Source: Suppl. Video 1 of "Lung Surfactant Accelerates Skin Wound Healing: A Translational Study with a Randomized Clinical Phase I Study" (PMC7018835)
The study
The authors test whether a bovine lung surfactant preparation (Alveofact, "Alv"), normally used in the lungs of preterm infants, affects skin wound repair. They use cultured human skin cells, mouse skin wounds and a clinical phase I study in volunteers.

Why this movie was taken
It is the untreated control of a set of three scratch tests; the companion videos show keratinocytes given Alv at 0.01 and 0.1 mg/mL. Primary human keratinocytes (from foreskin of boys under one year) were grown to a confluent layer and a scratch was made with a 200 µL pipette tip, leaving a cell-free gap as a model wound. Imaging is phase contrast, with no fluorescent marker, in a chamber at 37 °C and 5% CO2. Single panel. Images were taken every 2 min and the tests ran over 24 h, but no clock is printed and about half the file's frames are repeats, so the time per movie frame is unsure. No scale bar. The authors note that migratory behaviour varied between donors.

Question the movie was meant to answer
How do untreated keratinocytes on either side of a scratch behave over time, and how does the area of the gap change, if at all?

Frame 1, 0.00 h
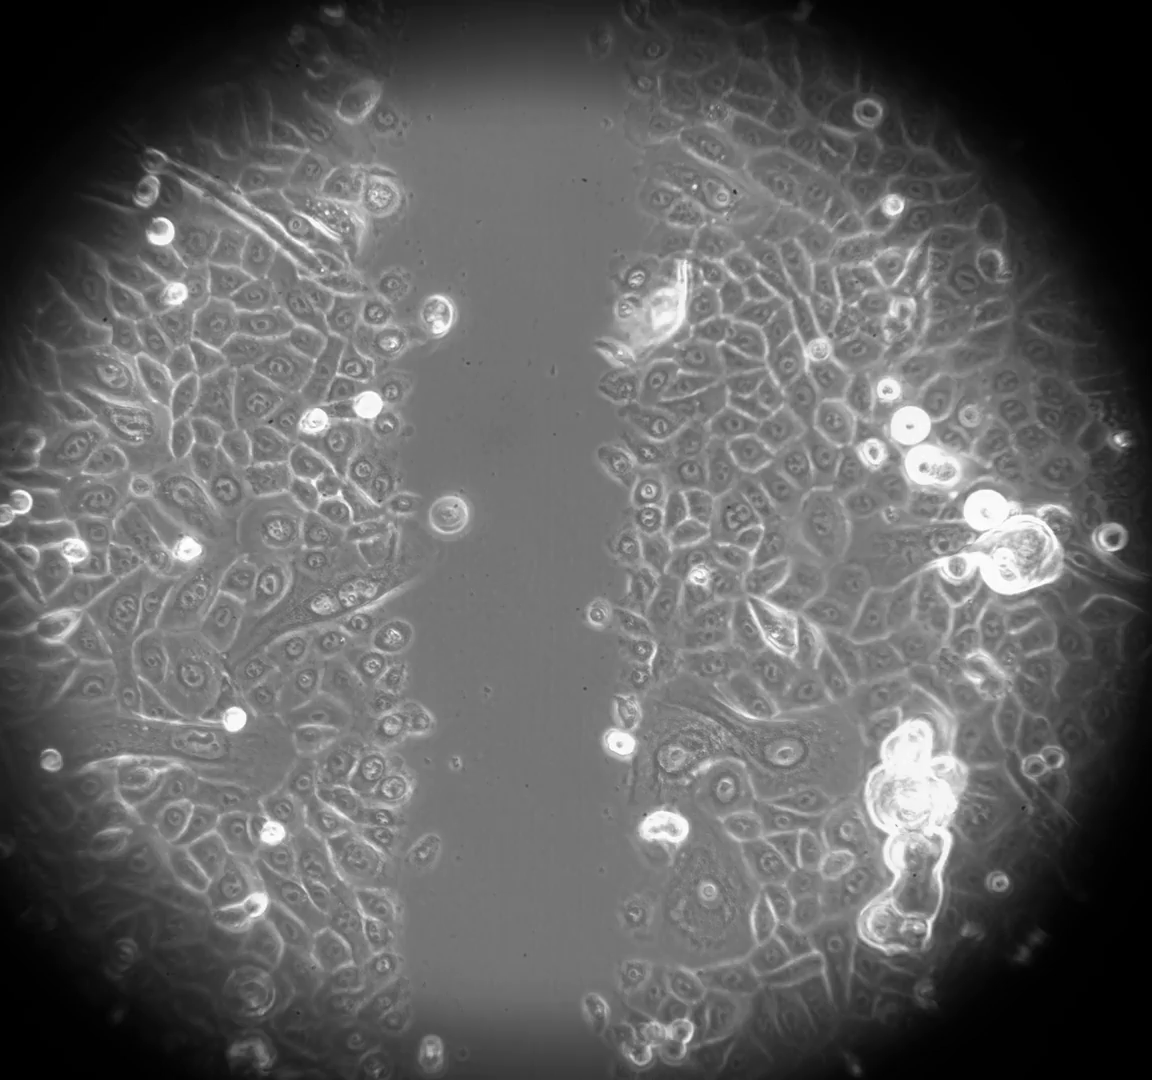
The system is a sheet of primary human keratinocytes, the epidermal cells that resurface a skin wound by crawling over exposed matrix. In such sheets, desmosomes and E-cadherin junctions couple neighbours mechanically, while integrins anchor each cell to the substrate. Losing neighbours on one side normally releases contact restraint and, with calcium waves and EGF-receptor signalling, drives Rac- and actin-based lamellipodia into the free space. This untreated control asks how far the cells' own motility, with perhaps some division, can shrink the gap without surfactant.

The sheet has just been wounded and the margins have not yet visibly mobilised: both edges are nearly straight, the lane between them is almost bare, and the border cells are small and rounded, with no broad lamellipodia. They have probably retracted after losing tension and attachments. Behind them, most cells form a tight polygonal mosaic with clear nucleoli, so the layer looks largely healthy. It is also mixed: small cells, probably the more proliferative ones, sit among very large, flat, granular cells that are likely differentiating or senescent. The bright, rounded cells and clumps are loosely attached, dying, dividing or piled up; a still frame cannot separate these. A few detached cells lie in the gap, and the folded flap at one margin is probably sheet torn by the tip.

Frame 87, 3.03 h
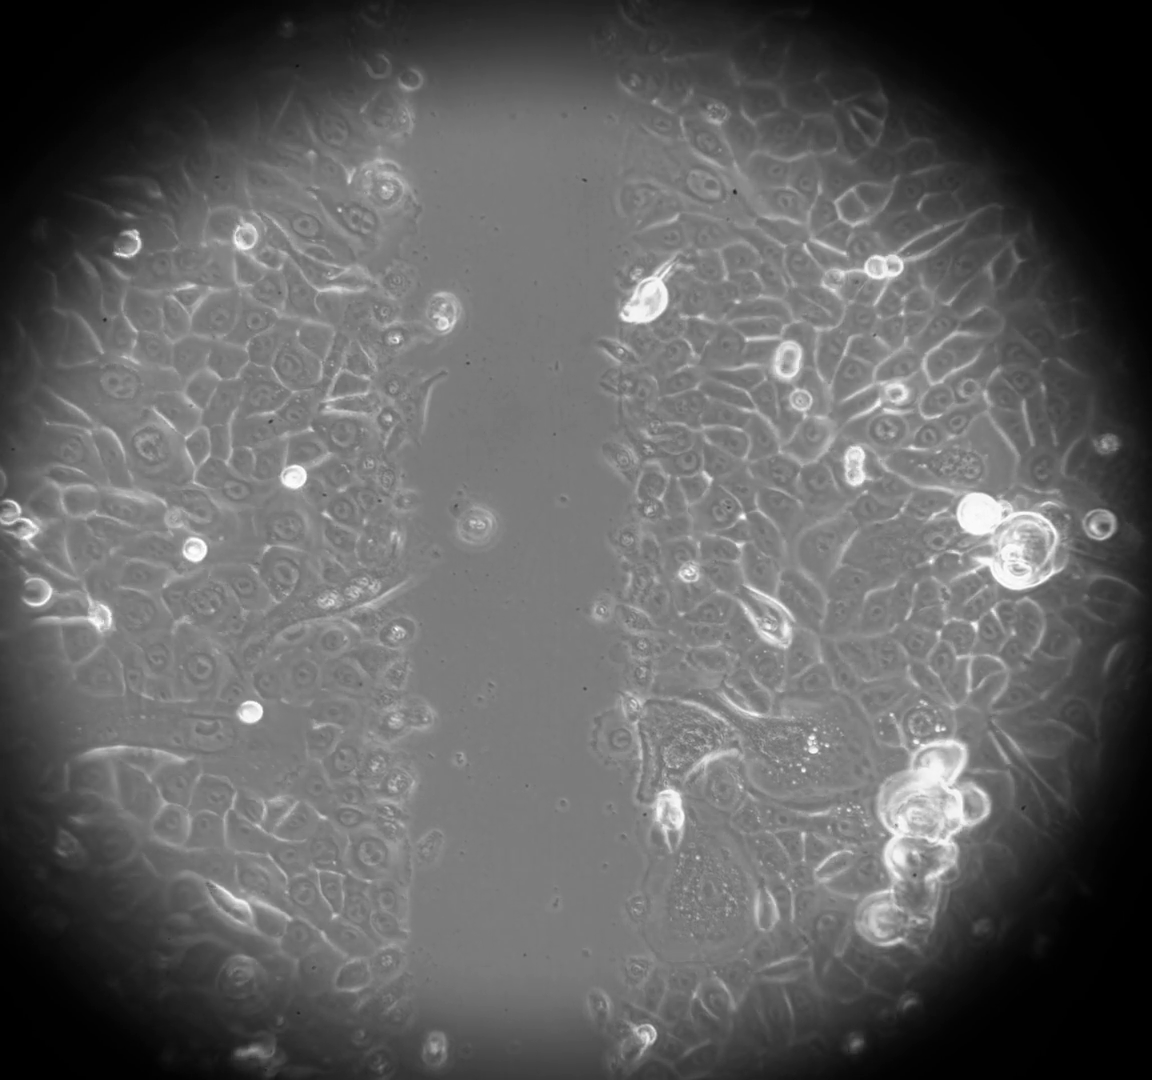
The sheet is re-adhering and remodelling behind its margins rather than closing the wound: the gap is almost as wide as at the start, and most border cells stay small and compact, with no continuous lamellipodial front. Scratch-damaged border cells may be holding back healthier neighbours, or the cells may still be rebuilding integrin adhesions and motile machinery.

Motility is not absent. A rounded cell on the margin beside the large granular cells flattens between about 1 and 1.5 h into a thin skirt reaching slightly into the gap, and an isolated gap cell also flattens. Behind the edge, a bright oval cell spreads into a broad granular one, so at least some bright cells were viable. Neighbours also change shape and packing, with dimmer borders consistent with flattening. One rounded cell becomes two-lobed by 3 h, possibly dividing. Large flat cells gain refractile vesicles, perhaps from stress or endocytosis. The torn flap briefly extends, then recoils into a compact mass, without bridging the wound.

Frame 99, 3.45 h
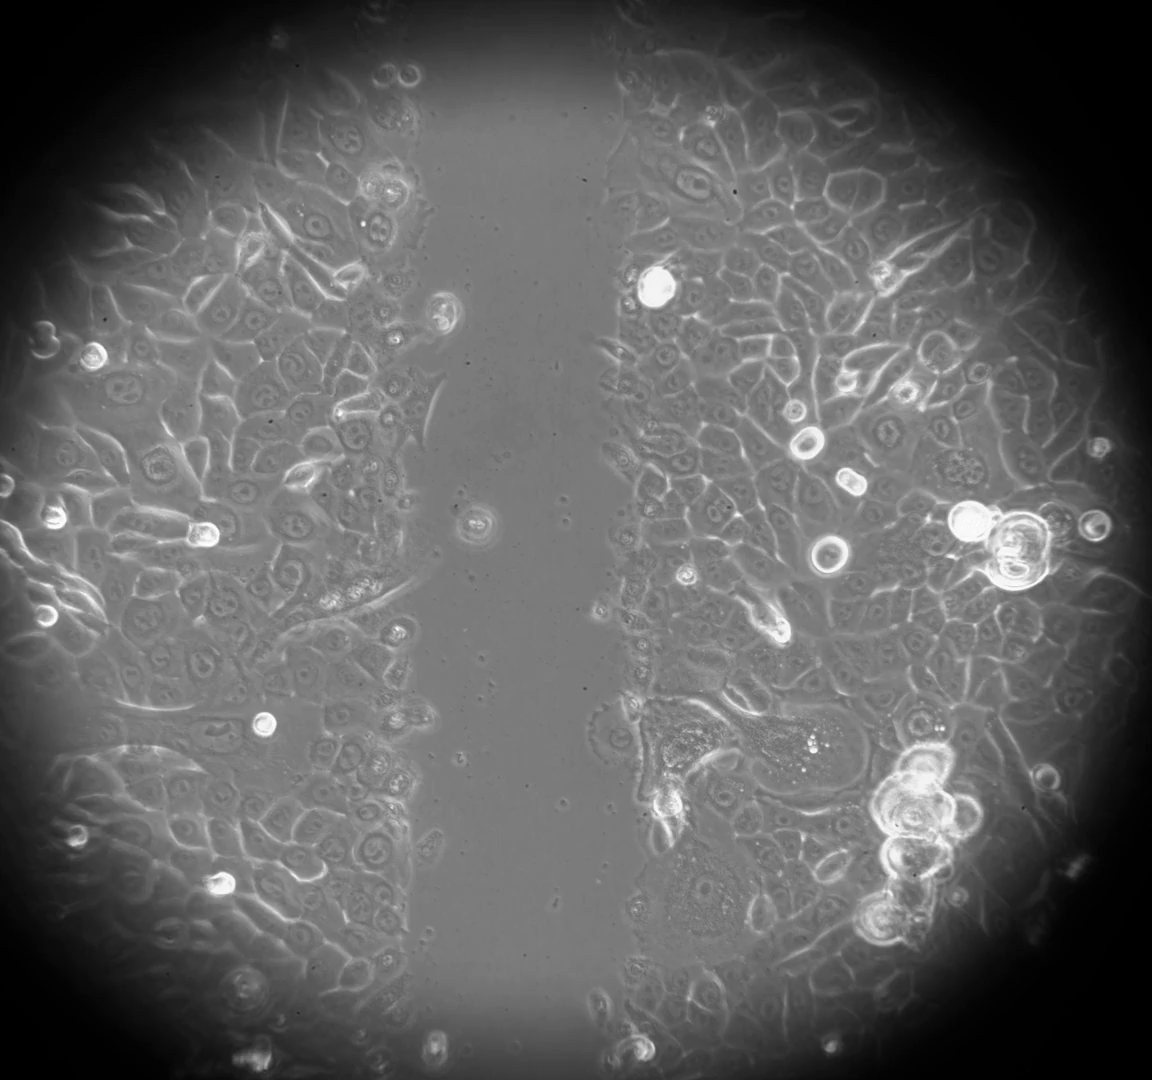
The sheet is renewing itself behind the wound, and division is now directly visible. An oval, rounded keratinocyte a few rows back pinches into two equal lobes between 3.03 and 3.10 h and stays paired through 3.38 h, as expected of an actomyosin ring completing cytokinesis. This strengthens the earlier suggestion that some bright round cells are mitotic.

At 3.45 h the mosaic has changed everywhere at once after minutes of near stillness, so recorded time was probably skipped and speeds across this step cannot be read. By then the dividing pair is no longer where it was, perhaps having re-spread, and two smooth, ring-like cells stand rounded nearby, probably entering mitosis. The torn flap has become a compact ball.

At the margins, a few cells hold thin, curved lamellae, one fanning wider into the gap, so protrusion is local. Most border cells remain compact, and the gap is hardly narrower: neither division nor rearrangement behind them has yet become collective advance.

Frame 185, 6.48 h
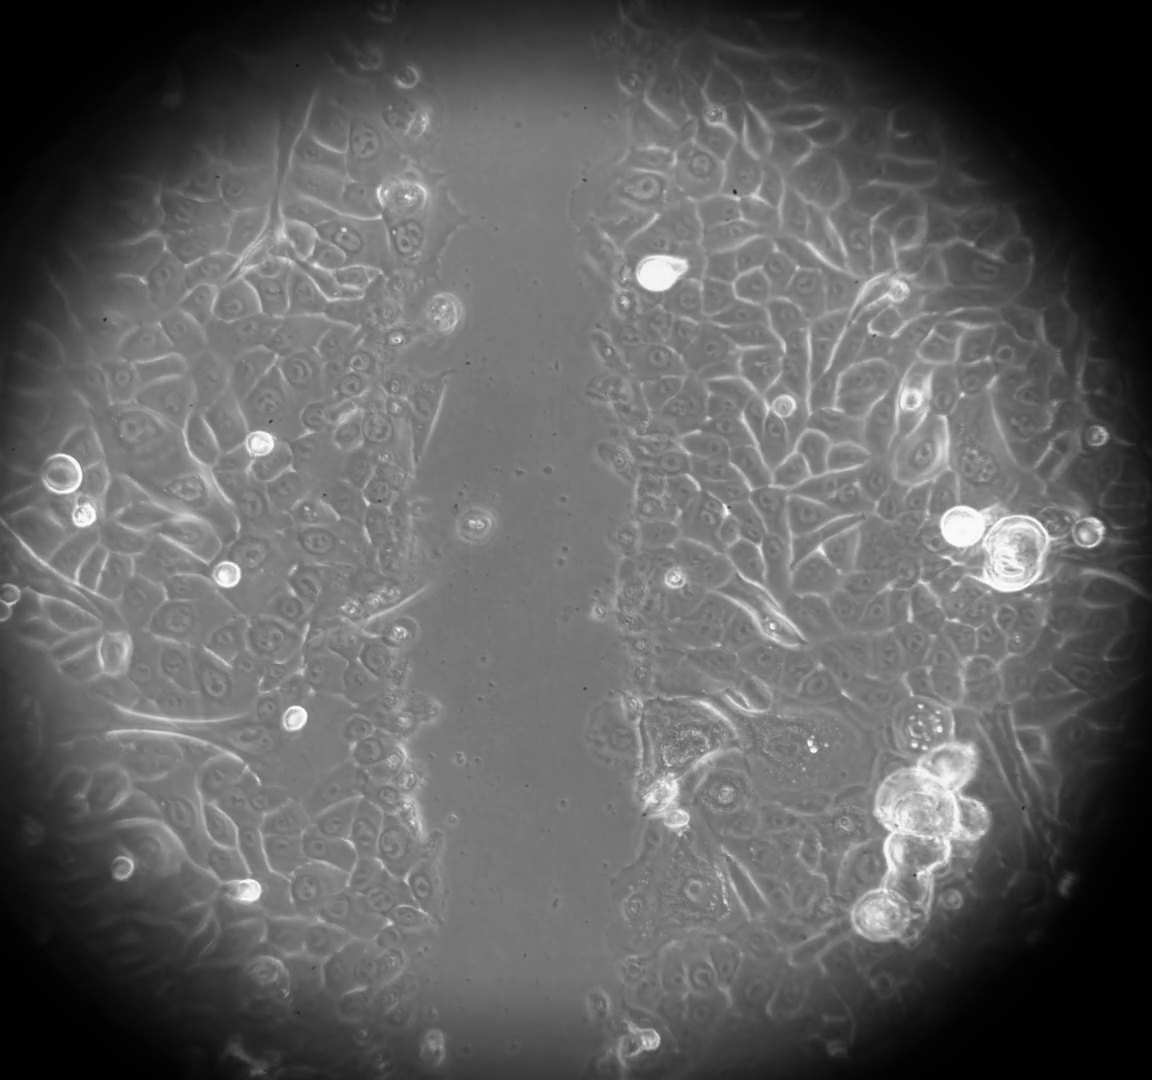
Cell movement toward the wound has begun, but only along some stretches of the margin. Near one end of the lane, opposing cells extend thin, broad lamellae and the gap clearly narrows. Their bodies follow: on one side a large cell with a clear nucleus moves steadily toward the gap, and across from it several nuclei shift the same way. The isolated gap cells stay put, so this is migration rather than stage drift. Front cells are probably pulling followers through cadherin junctions while integrins grip the substrate. Along the middle, the small, compact border cells barely move, supporting the idea that damaged cells hold healthier neighbours back.

Behind the front, both ring-like cells proved mitotic: they split between 3.45 and about 4.5 h, and daughters re-spread by about 5 h. Another nearby rounds up by 4.96 h, becomes two-lobed at 5.45 h, then flattens. These divisions add cells, but closure still depends on spreading and crawling at the edge.

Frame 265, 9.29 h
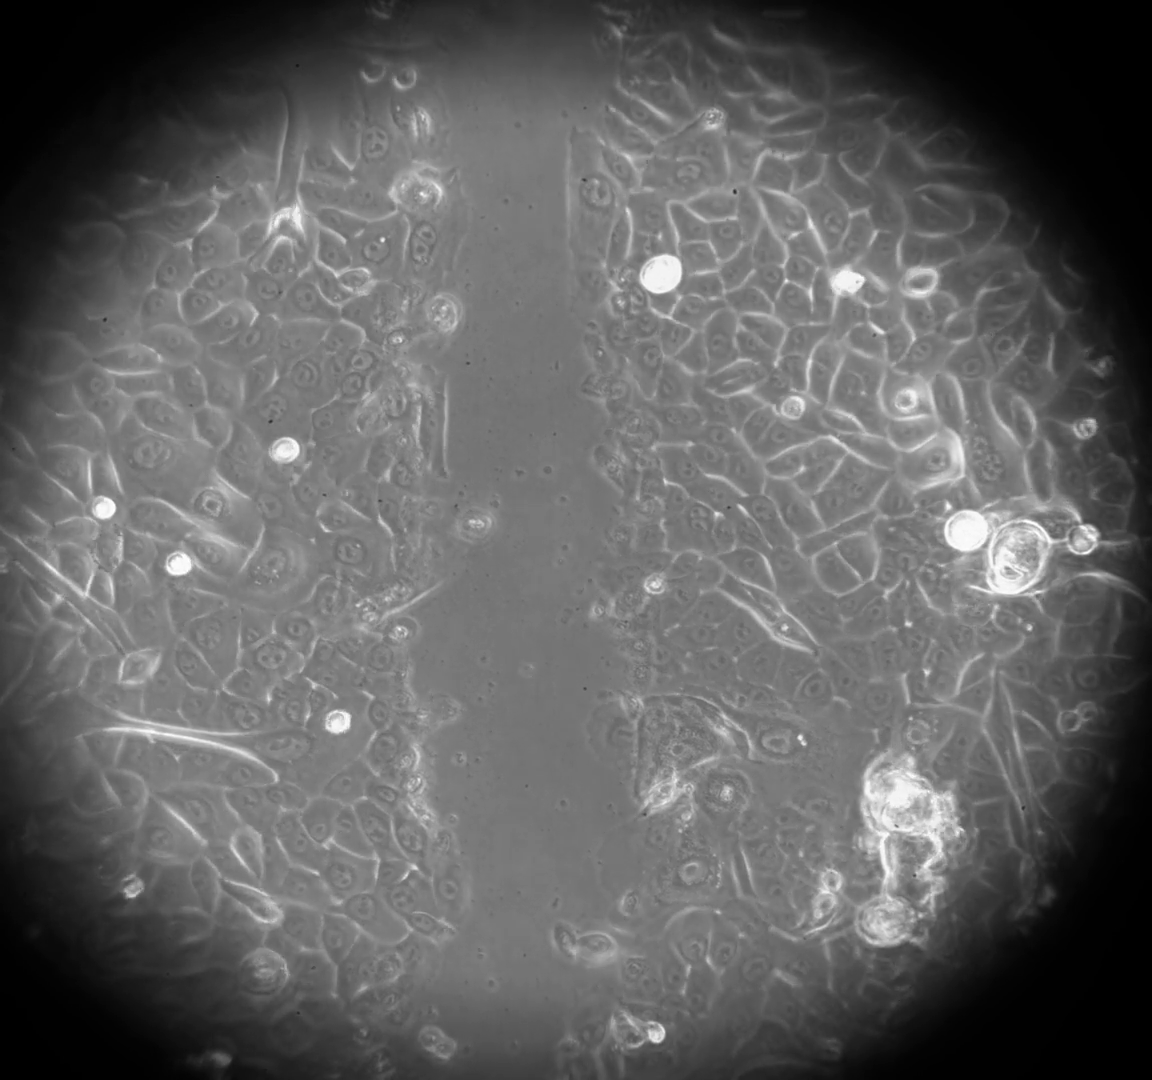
Migration is continuing, but near the already narrowed end of the gap the front cells are mainly bringing their bodies up behind lamellae they laid down earlier. On one margin a nucleus advances steadily to just behind a now straight, thin edge that itself barely moves, probably because actomyosin contraction is pulling the body forward over established adhesions. Behind the opposite margin the followers shift toward the wound together, by a quarter to half a cell width, so movement reaches several rows back. Toward the other end, a border cell's edge and nucleus advance together, and from about 8.3 h an elongated cell moves into and along the gap, less tightly tied to the sheet. The compact border cells in the middle remain nearly fixed, so closure is uneven, yet the open area falls by roughly a sixth.

Renewal also continues: far behind one margin a smooth round cell becomes two-lobed by 6.93 h and then flattens. A bright two-lobed body behind the other margin does not come from a local division: it slides over the sheet from about 8.2 h and settles by about 9 h, so it is a loose doublet that has landed. Meanwhile, the piled-up clump turns from smooth balloons into a ragged mass, suggesting degeneration, while the adherent sheet around it stays intact.

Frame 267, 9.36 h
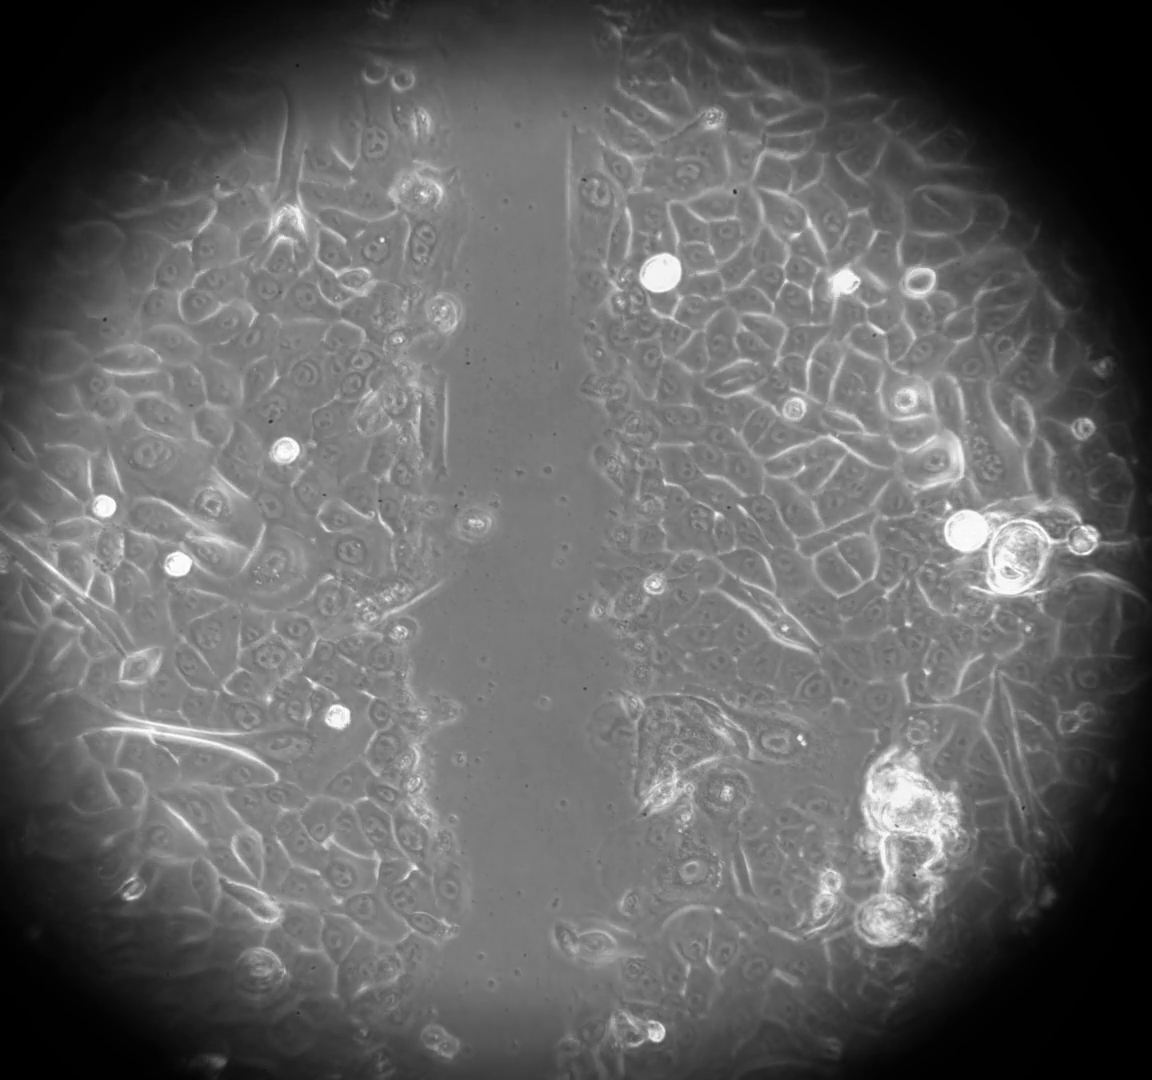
Over these few minutes the sheet remodels its cell contacts without advancing. Behind the wound, keratinocytes make small changes in outline. A cell a few rows behind one margin shows a brighter, slightly extended border on its wound-facing side, and contacts shift among the elongated cells far from the gap. This probably reflects local ruffling and junctional actomyosin tension, although slight focus changes could add to it.

The margins and isolated gap cell hold position, including the straight lamellar edge near the narrowed end, so the gap has not measurably closed. The bright round cells stay round and none cleaves, so whether they are mitotic or loosely attached remains open. Stable margins beside shifting contacts fit slow, uneven migration, but the interval is too short to show that advance has stopped.

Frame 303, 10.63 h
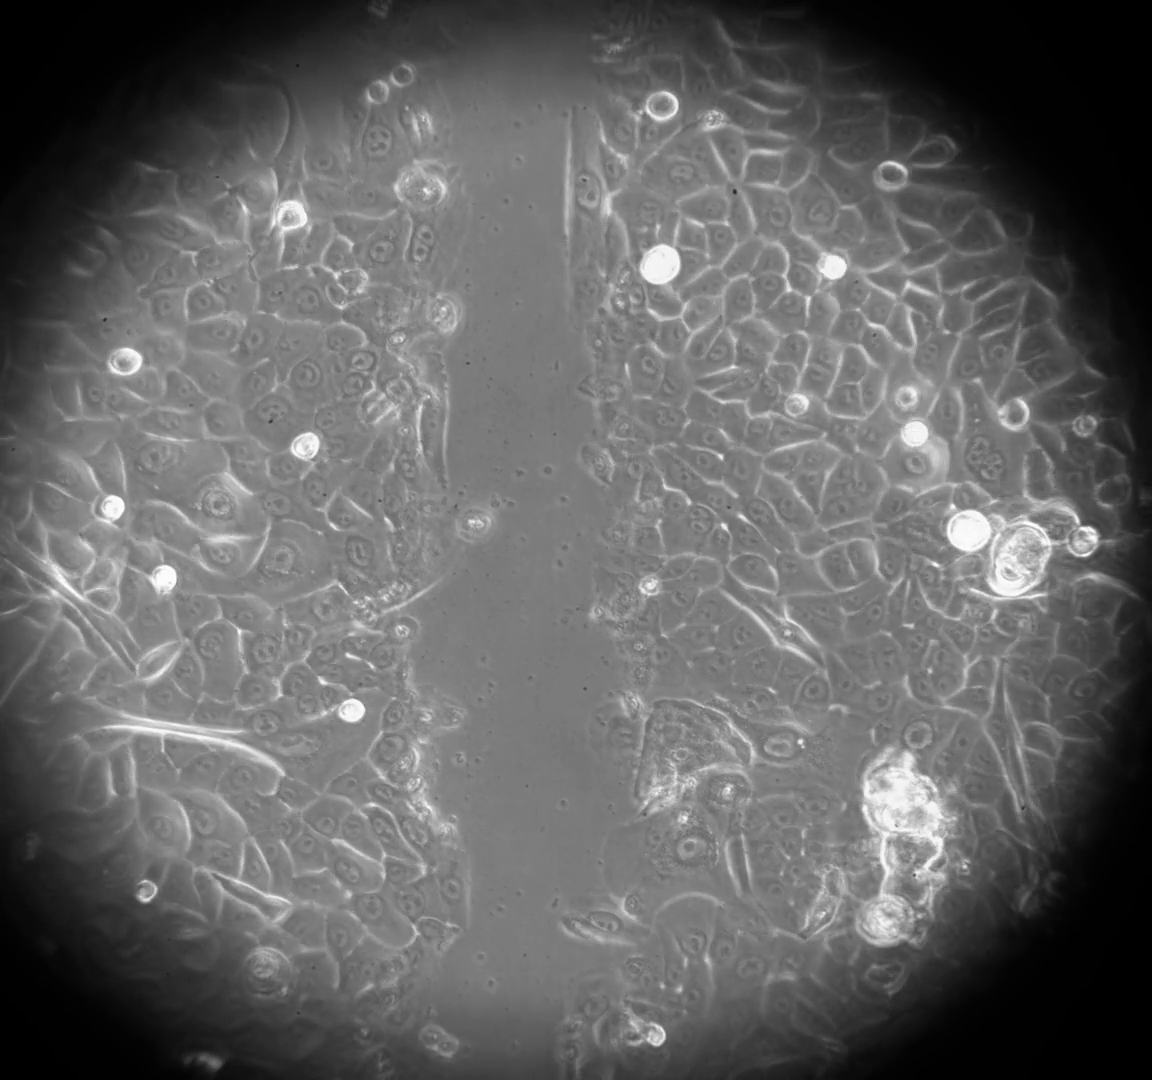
The sheet is still moving into the wound while it makes new cells behind it. Behind one margin the followers keep shifting toward the gap at about the pace of the previous hours, and the open area falls by about 6%. Well back from the other margin, the smooth ring-like cell left unresolved at 9.36 h was mitotic: it cleaves by 9.78 h, and its daughters flatten back into the mosaic by about 10.4 h as they presumably rebuild integrin and cadherin contacts. From about 10 h several more cells round up on both sides, including a tailed, spread cell, probably as mitotic entry loosens adhesions and cortical actomyosin stiffens. None has yet cleaved. One that rounded by 9.99 h is compact and very bright by 10.63 h, so it could instead be detaching or dying. The solid bright spheres persist without splitting, which favours loosely attached or dying cells.

At the narrowed end, a border cell's body elongates along its straight edge, but that edge hardly moves, and the compact border cells also stay put. Rows behind are therefore closing up on a margin that yields only in places.

